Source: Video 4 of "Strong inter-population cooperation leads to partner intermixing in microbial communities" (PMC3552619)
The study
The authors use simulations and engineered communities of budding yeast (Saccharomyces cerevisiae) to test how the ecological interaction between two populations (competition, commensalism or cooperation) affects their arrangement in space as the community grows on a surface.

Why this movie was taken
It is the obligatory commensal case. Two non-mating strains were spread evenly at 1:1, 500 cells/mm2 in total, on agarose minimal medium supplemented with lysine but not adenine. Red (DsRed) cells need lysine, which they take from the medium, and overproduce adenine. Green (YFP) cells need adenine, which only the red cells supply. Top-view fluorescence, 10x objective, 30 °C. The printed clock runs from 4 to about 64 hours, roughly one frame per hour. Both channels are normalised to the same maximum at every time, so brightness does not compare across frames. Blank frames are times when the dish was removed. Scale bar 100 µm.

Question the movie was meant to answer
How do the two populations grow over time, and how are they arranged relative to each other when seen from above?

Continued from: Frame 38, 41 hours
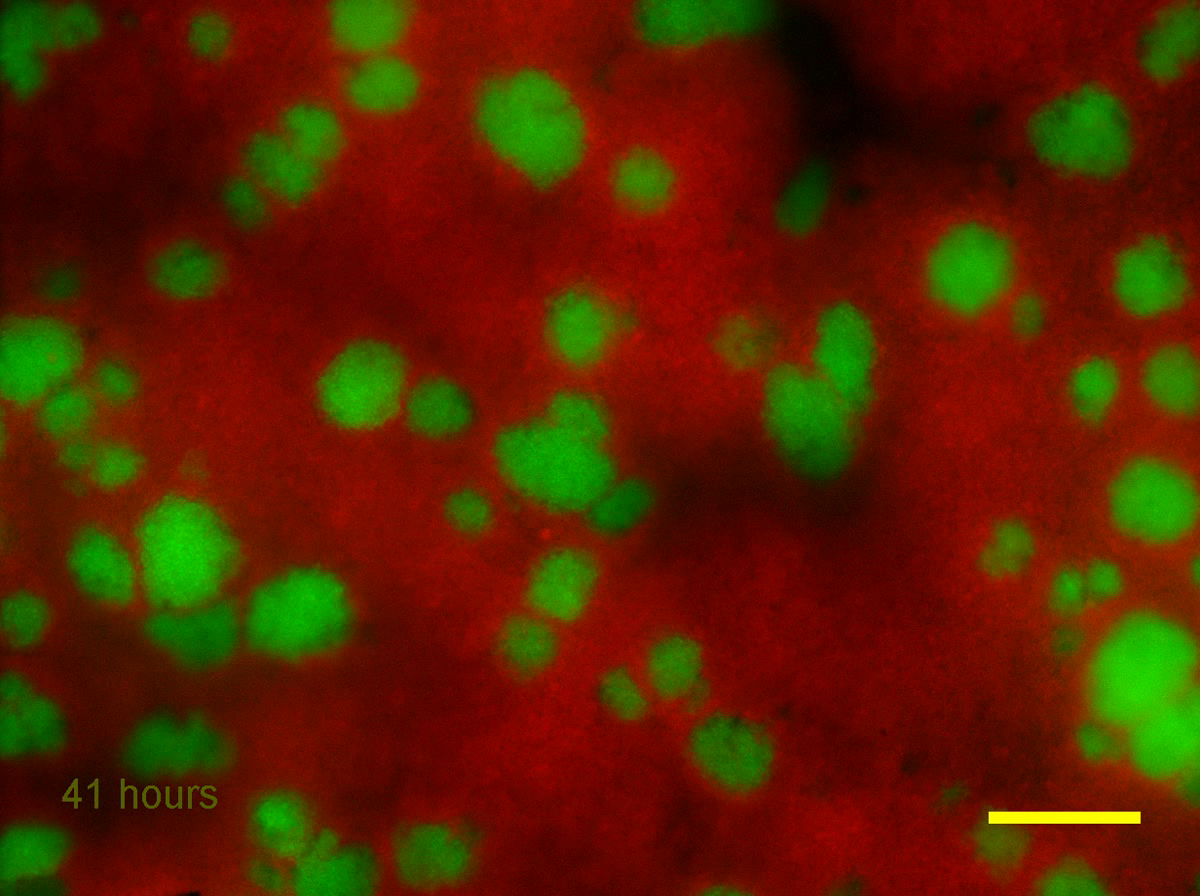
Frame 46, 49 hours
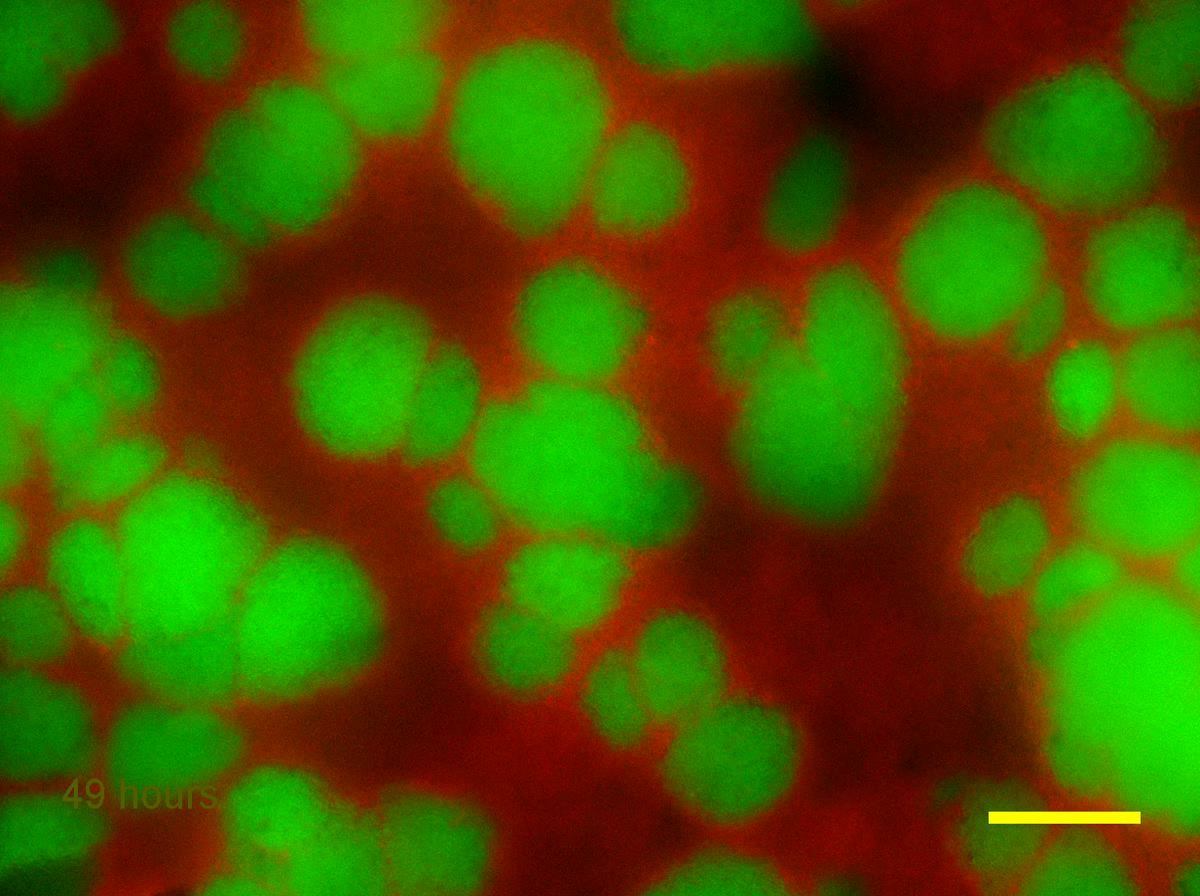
The YFP strain keeps expanding strongly on shared adenine and is becoming a major part of the visible community. Most patches widen steadily, about 1.4- to 1.7-fold: mid-sized ones from roughly 55 to 90–95 µm and small ones from 30–40 to 45–65 µm. Their area grows two- to threefold, similar to the last interval, so adenine supply still supports division, with no clear slowdown.

Because producers already cover nearly all the agarose, YFP patches must push them aside, overgrow them, or both; a top view cannot tell. Neighbouring patches flatten where they meet, and small ones become wedges. Thin seams persist between many, some probably holding trapped producers, so contact does not always mean fusion. The stronger DsRed rims around patches may be displaced producers, though YFP glow contributes.

A formerly faint, speckled patch becomes larger and more solid, so it was probably emerging rather than lost. YFP growth at its edges helps narrow the last large gap.

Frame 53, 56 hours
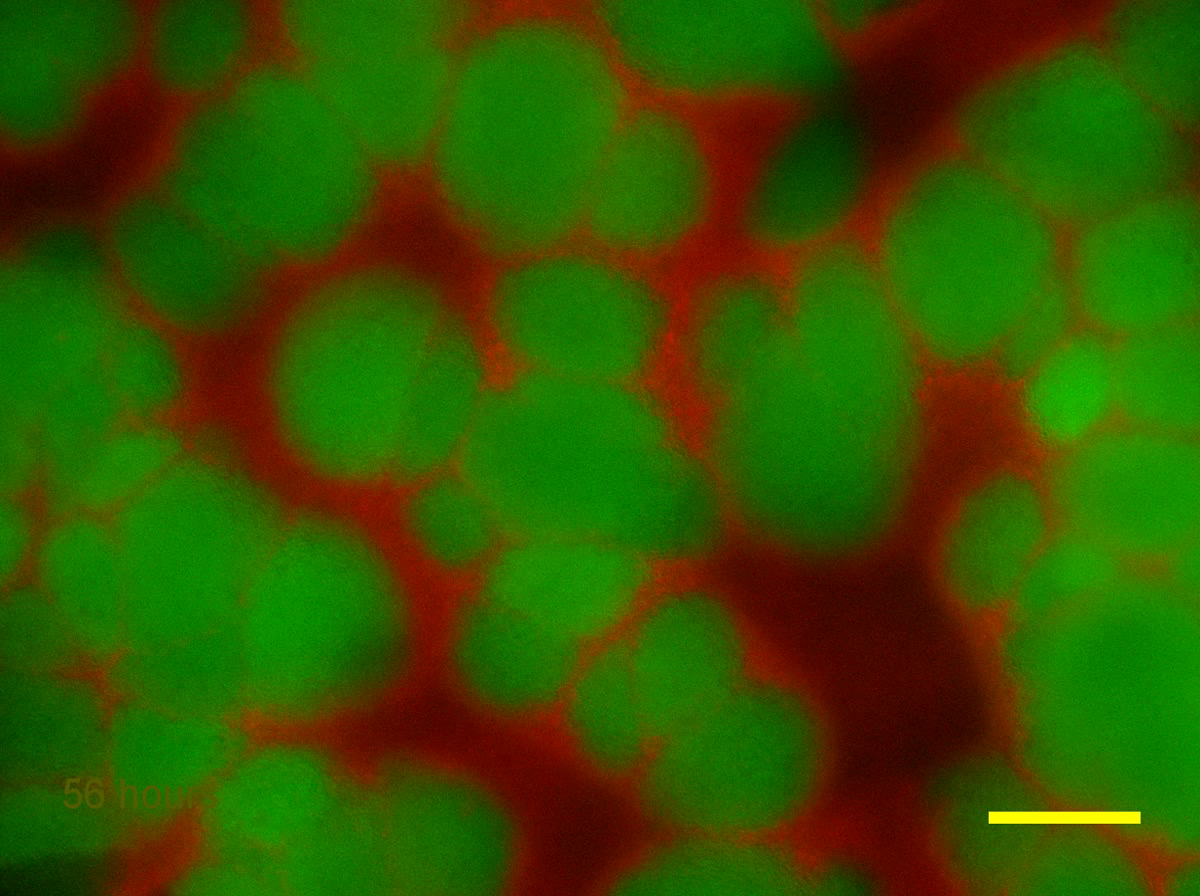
The YFP strain keeps expanding on shared adenine, but its spread across the surface is slowing. Well-outlined patches widen steadily to only about 1.2–1.3 times their diameter in seven hours, from roughly 100 to 120 µm for large ones and 40 to 50 µm for small ones. Area therefore grows about 1.4- to 1.7-fold, against two- to threefold before. Crowding, weaker nutrient supply or more upward growth could each explain this.

Neighbours now shape growth. A patch pressed against another beneath the central group widens sideways into producer territory but hardly lengthens, and flattened seams persist between touching patches. YFP patches converging from both sides pinch the last bare gap down to a dim notch. The DsRed producers remain visible as a connected but narrowing network, including a broad, dimmer DsRed area that is probably a low valley. YFP cells occupy roughly 65% of the view. Producers may still lie hidden beneath, so this is not a population count.

The largest patch is now dimmer at its centre than its margin, perhaps because the dome has risen out of focus or because older inner cells are less active.

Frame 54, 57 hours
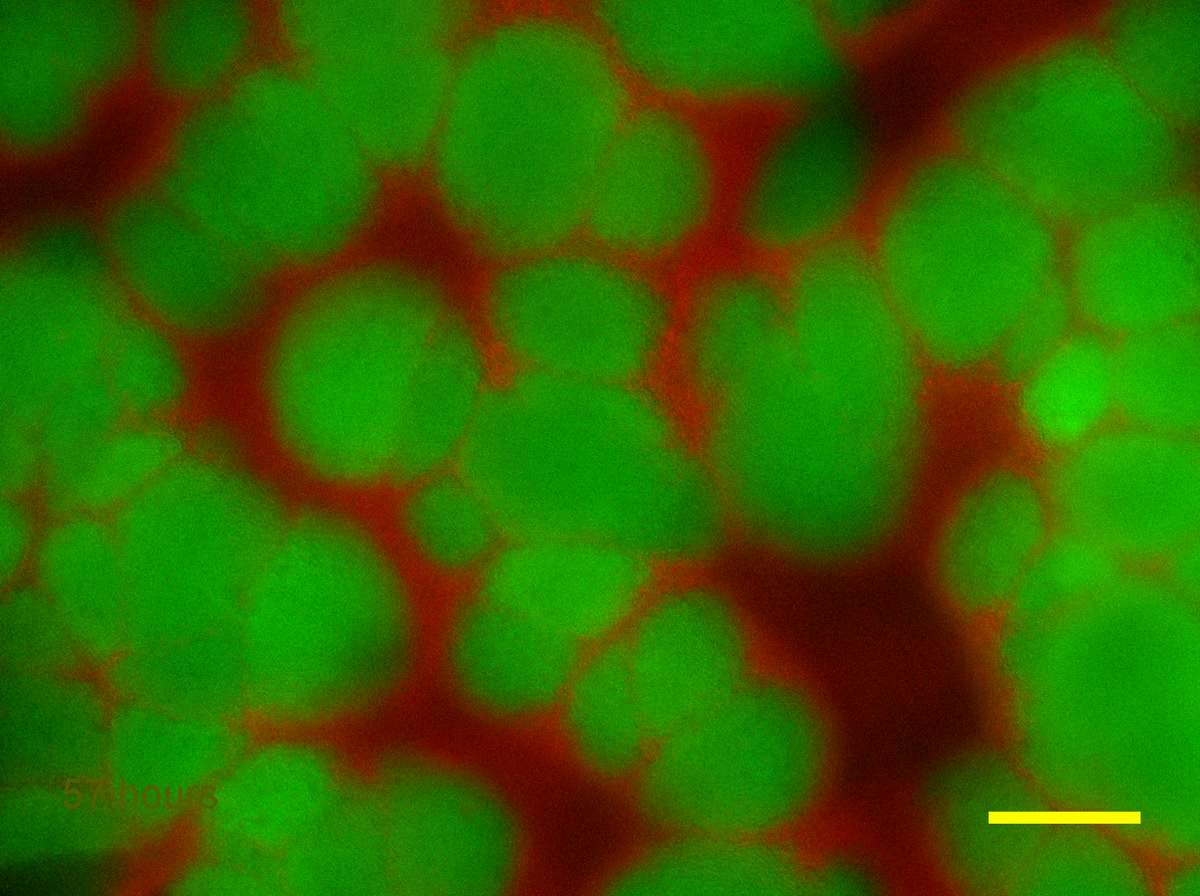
The YFP strain is still growing on shared adenine, but only by a small step in this hour. Patches bordering producers widen by a few micrometres at most, about 1–4% for well-outlined ones. This roughly matches the slowed pace of the previous seven hours, so growth has neither stopped nor visibly recovered.

The large lobed patch and the smaller oval one that face the broadest DsRed area each push their free margins slightly into it. That area is dim but not bare: it keeps a clear DsRed signal, about 70% of the brightest parts of the network, so producers occupy it, probably as a low valley between domes. Seams between touching YFP patches barely move, as expected if neighbours confine each other. Producers keep their connected network, thinned slightly where YFP margins advance; whether they are displaced or overgrown remains hidden from above.

No new YFP patch appears, so the added cells stay within existing lineages. The stronger YFP signal this hour cannot be read as more cells or more reporter, because each frame is rescaled.

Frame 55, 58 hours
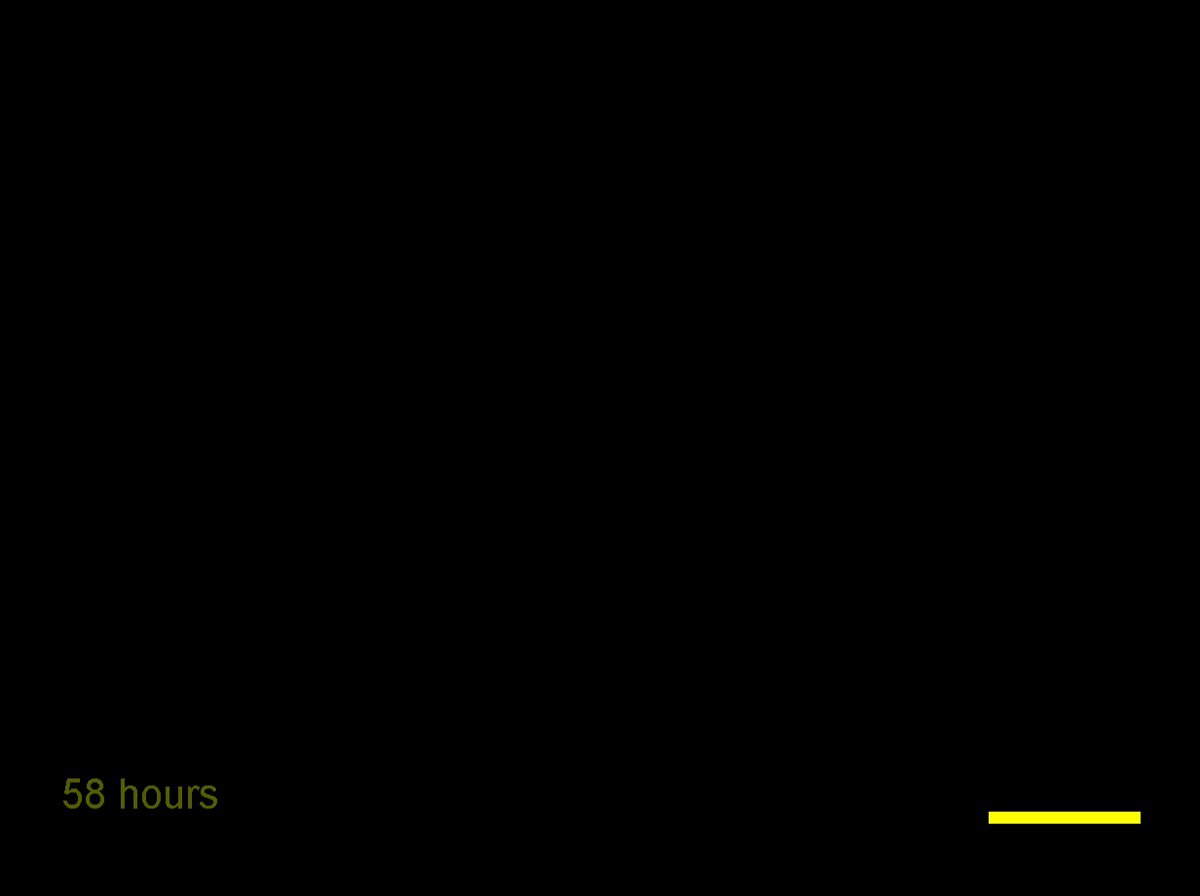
The community is hidden again at 58 hours: the DsRed producers and the YFP strain both vanish from the whole surface at once, with no trace even when the frame is brightened. As at 24 hours, this fits the dish being off the microscope; neither death nor adenine shortage would erase dense patches of both strains, and their fluorescent proteins, within an hour.

The frame therefore gives no evidence on growth or arrangement. The YFP patches presumably kept living on adenine from the producers around and perhaps beneath them. At the last pace, about 2–4% in width per hour, they would have widened by only a few micrometres, or less if the dish cooled below 30 °C. When the signals return, any apparent jump in patch size or sharpness should first be checked against a shift in field or focus, which matters more now that the mounds are probably tall.

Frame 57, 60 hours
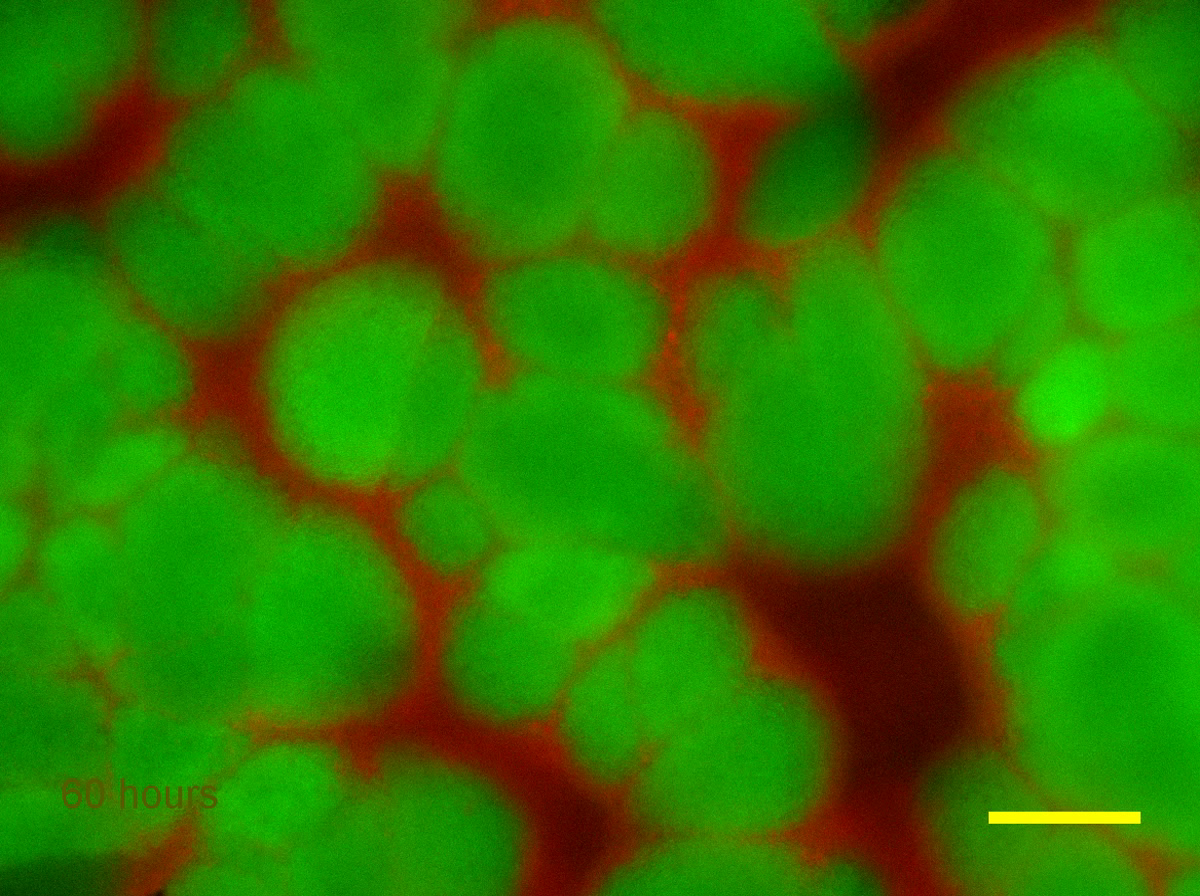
The community comes through the blank period with its layout intact: YFP cells, still supported by producer-supplied adenine, form crowded domes within a thinning but connected DsRed network. Large single patches now measure roughly 120–155 µm across and a small isolated one about 60 µm. A large dome is about 9 µm wider than at 57 hours, close to 3 µm per hour, which fits continued growth at the earlier slowed pace. The domes sit where they were, so the field did not shift, although a focus change could account for part of the gain.

YFP patches now cover roughly three quarters of the view, yet flattened seams still separate many neighbours, so their lineages meet without mixing. DsRed is stronger along many patch margins than in the middle of the wider channels. Producers are probably piled against the domes, with the channels as lower, out-of-focus valleys, though YFP glow may add to the rims.

The broadest DsRed valley is still roughly 130–140 µm wide but narrows as YFP domes on its sides advance. It is dim but occupied by producers, so hardly any bare agarose remains in view. Several big domes are dimmer centrally, consistent with height or ageing inner cells; this view cannot separate them.

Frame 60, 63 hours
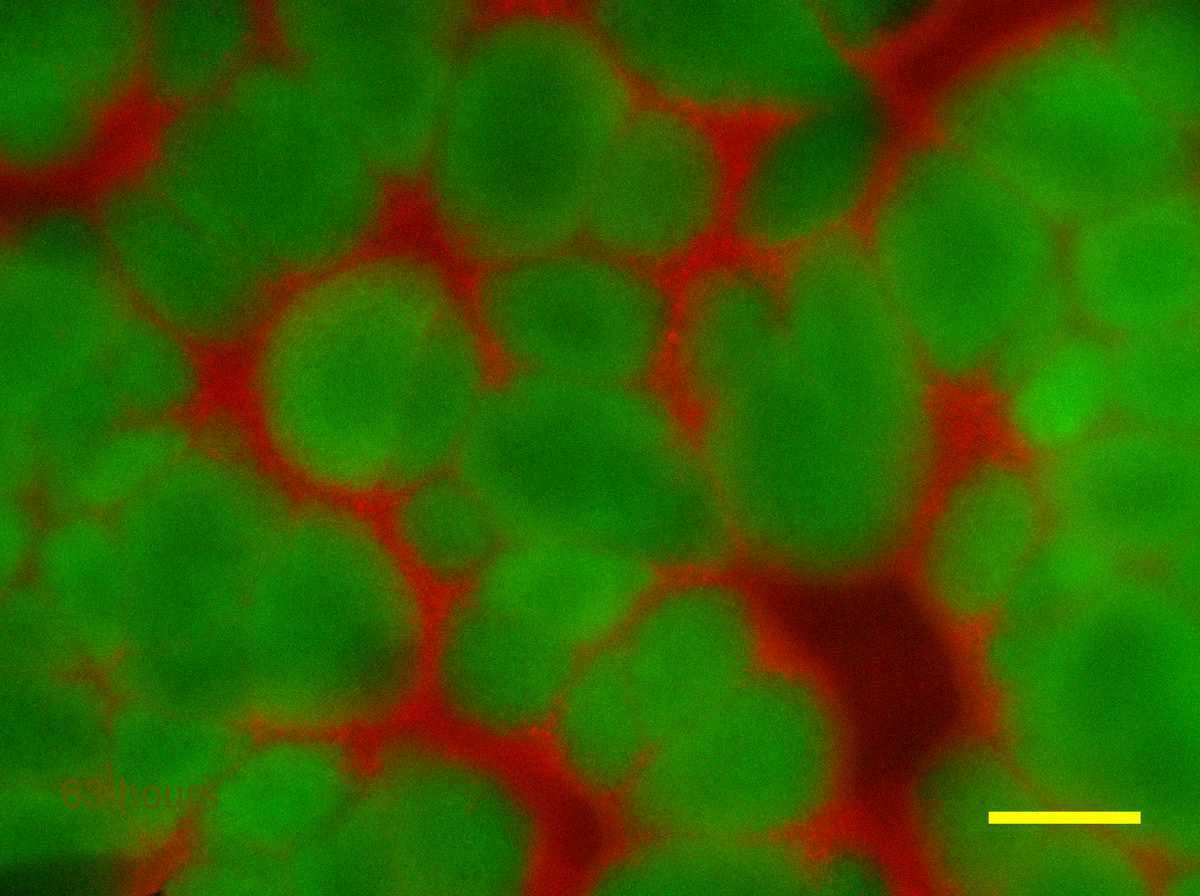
The YFP strain spreads sideways only slowly now. Over three hours most patch margins move by no more than about 1–5 µm, and the YFP-covered share of the view rises by only about three percentage points, half the rise of the previous three hours. The small isolated patch stays near 60 µm and seams between touching domes hold. The broad DsRed valley still narrows by roughly 8–13 µm as domes on its sides advance, so growth has not ended. With no bare surface left to enter, crowding by producers and other domes could slow the spread; falling nutrients or adenine could too, and cells may be adding height unseen. The view cannot rank these.

The DsRed producers persist as a connected network, and several junctions between domes now look more evenly filled, not just rimmed. Producers may be thickening there, but a focus change could do the same. The weaker YFP and stronger DsRed signals follow the rescaling and do not show producers regaining ground. Several YFP domes become dimmer at their centres relative to their margins, still consistent with height or ageing inner cells.

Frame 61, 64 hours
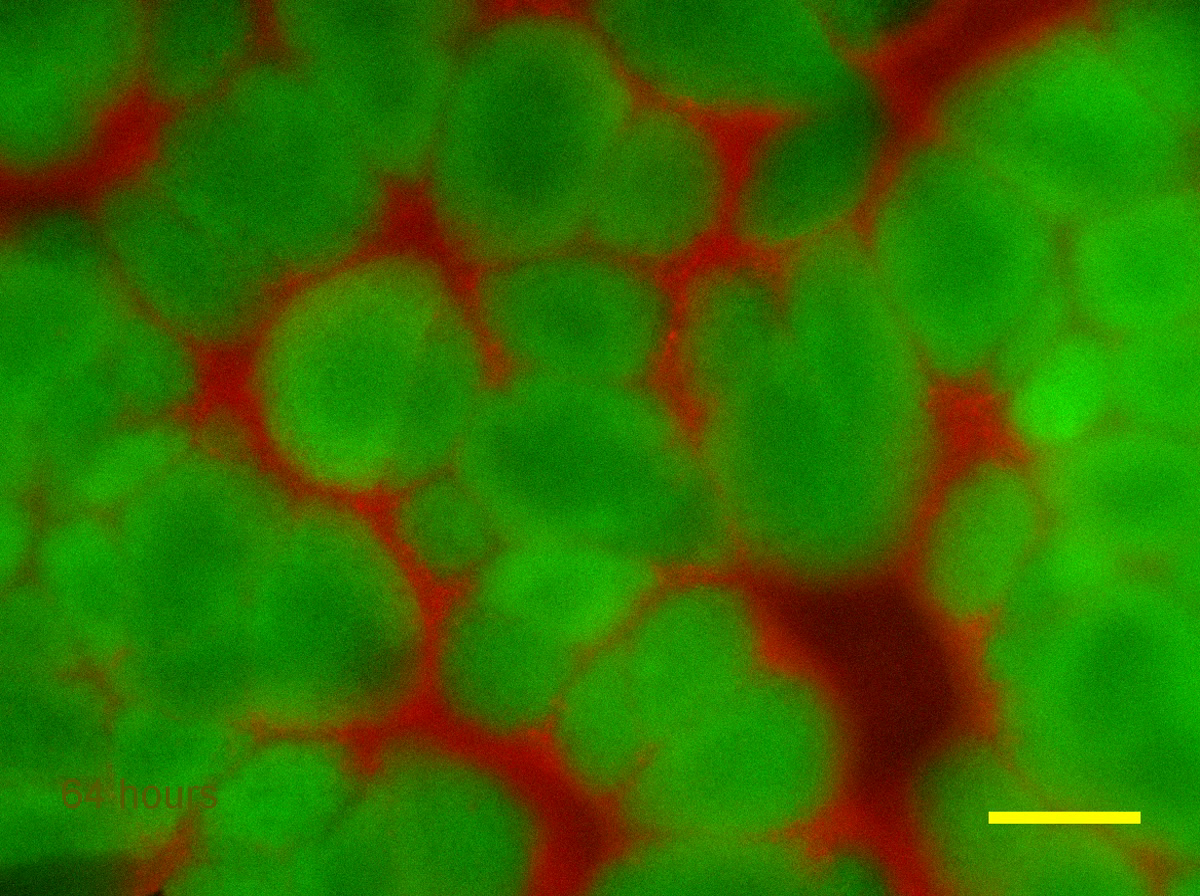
The community is almost static over this last hour: most YFP domes bordering producers shift by only about 1–3 µm, close to what can be resolved. The domes facing the broad DsRed valley advance just as little. Because producers occupy that valley, its persistence does not show that free space was available, so crowding, falling nutrients or adenine, and upward growth all remain possible reasons for the slow spread. The stronger YFP relative to DsRed follows the hourly rescaling, not a burst of growth.

Seen from above, the dependency has delayed the YFP strain without excluding it. Producers spread first; YFP cells then multiplied at sites they already held, most strongly from about 33 to 49 hours, and now form large domes separated by a connected DsRed network. The lineages remain patchy because daughters stay together, while diffusing adenine reaches them without fine mixing. Whether producers lie beneath the domes, and the true strain ratio, would need vertical sections and cell counts.

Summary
DsRed yeast grow on the supplied lysine and release adenine, and YFP yeast can sustain growth only on that adenine. Because daughters stay beside their mothers, each founder builds a patch, while adenine diffuses between patches. At 4 hours producers were small microcolonies and YFP cells mostly singles or pairs. By 12 hours the producers' area had risen about eightfold, roughly three doublings, while YFP cells had hardly divided. Producers merged by 19–23 hours and covered nearly all the agarose by 41; the last bare gap was pinched almost shut by 56. YFP clusters began dividing slowly between 12 and 19 hours, then grew strongly from 33 to 49, two- to threefold in area per eight hours. They slowed by 56 hours and spread only slowly by 60–64, with no bare agarose left. YFP area jumped about 1.6-fold across the blank at 24 hours, more than two hours at the surrounding pace would give, so a focus change or a longer interruption probably contributes.

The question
The producers grow first; the YFP population follows after a long lag, then expands until its patches cover about three quarters of the view. From above, the strains form YFP domes set in a connected, narrowing DsRed network, not a fine mixture. YFP patches arise mainly at sites already occupied, with no clear advantage for founders touching producers. Patches alone do not reveal the dependency: in the paper's equal-fitness competition movie, at the same density and ratio, the strains also segregate. There, however, both grow from the start and meet as side-by-side sectors, whereas here YFP founders lag and many are enclosed by producers. The movie answers the top-view part clearly: 4 and 12 hours show the lag, 33–49 the expansion, and 60–64 the final arrangement. It answers growth only partly, because brightness is rescaled and height is hidden. It cannot show whether YFP domes displaced producers or grew over them; 24, 58 and 59 hours are blank.

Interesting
First, YFP founders fare very unequally: some become domes over 100 µm wide, while others stay small or faint. Local adenine, burial by producers or different lag times could explain this. The inequality is clear, the cause uncertain. Tracking single founders with confocal imaging, and repeating with uniform added adenine, would separate these.

Second, YFP growth is strongest after producer spread has slowed. Adenine may accumulate as producers become dense, or lysine-limited producers may release more. In related lysine-requiring strains, the released purine was mainly hypoxanthine and inosine; hypoxanthine release was undetectable in excess lysine but clear under lysine limitation (PMC6402699). That favours the second idea, but this movie reports neither lysine nor purines. Measuring both over time, at different lysine and glucose levels, would test it.

Third, touching YFP domes often keep thin seams, and several large domes develop dim centres. Seams could be trapped producers or grooves between domes; dim centres could be height out of focus or less active inner cells. Confidence is moderate for the pattern and low for the causes. Vertical sections and a viability or growth reporter would distinguish them.

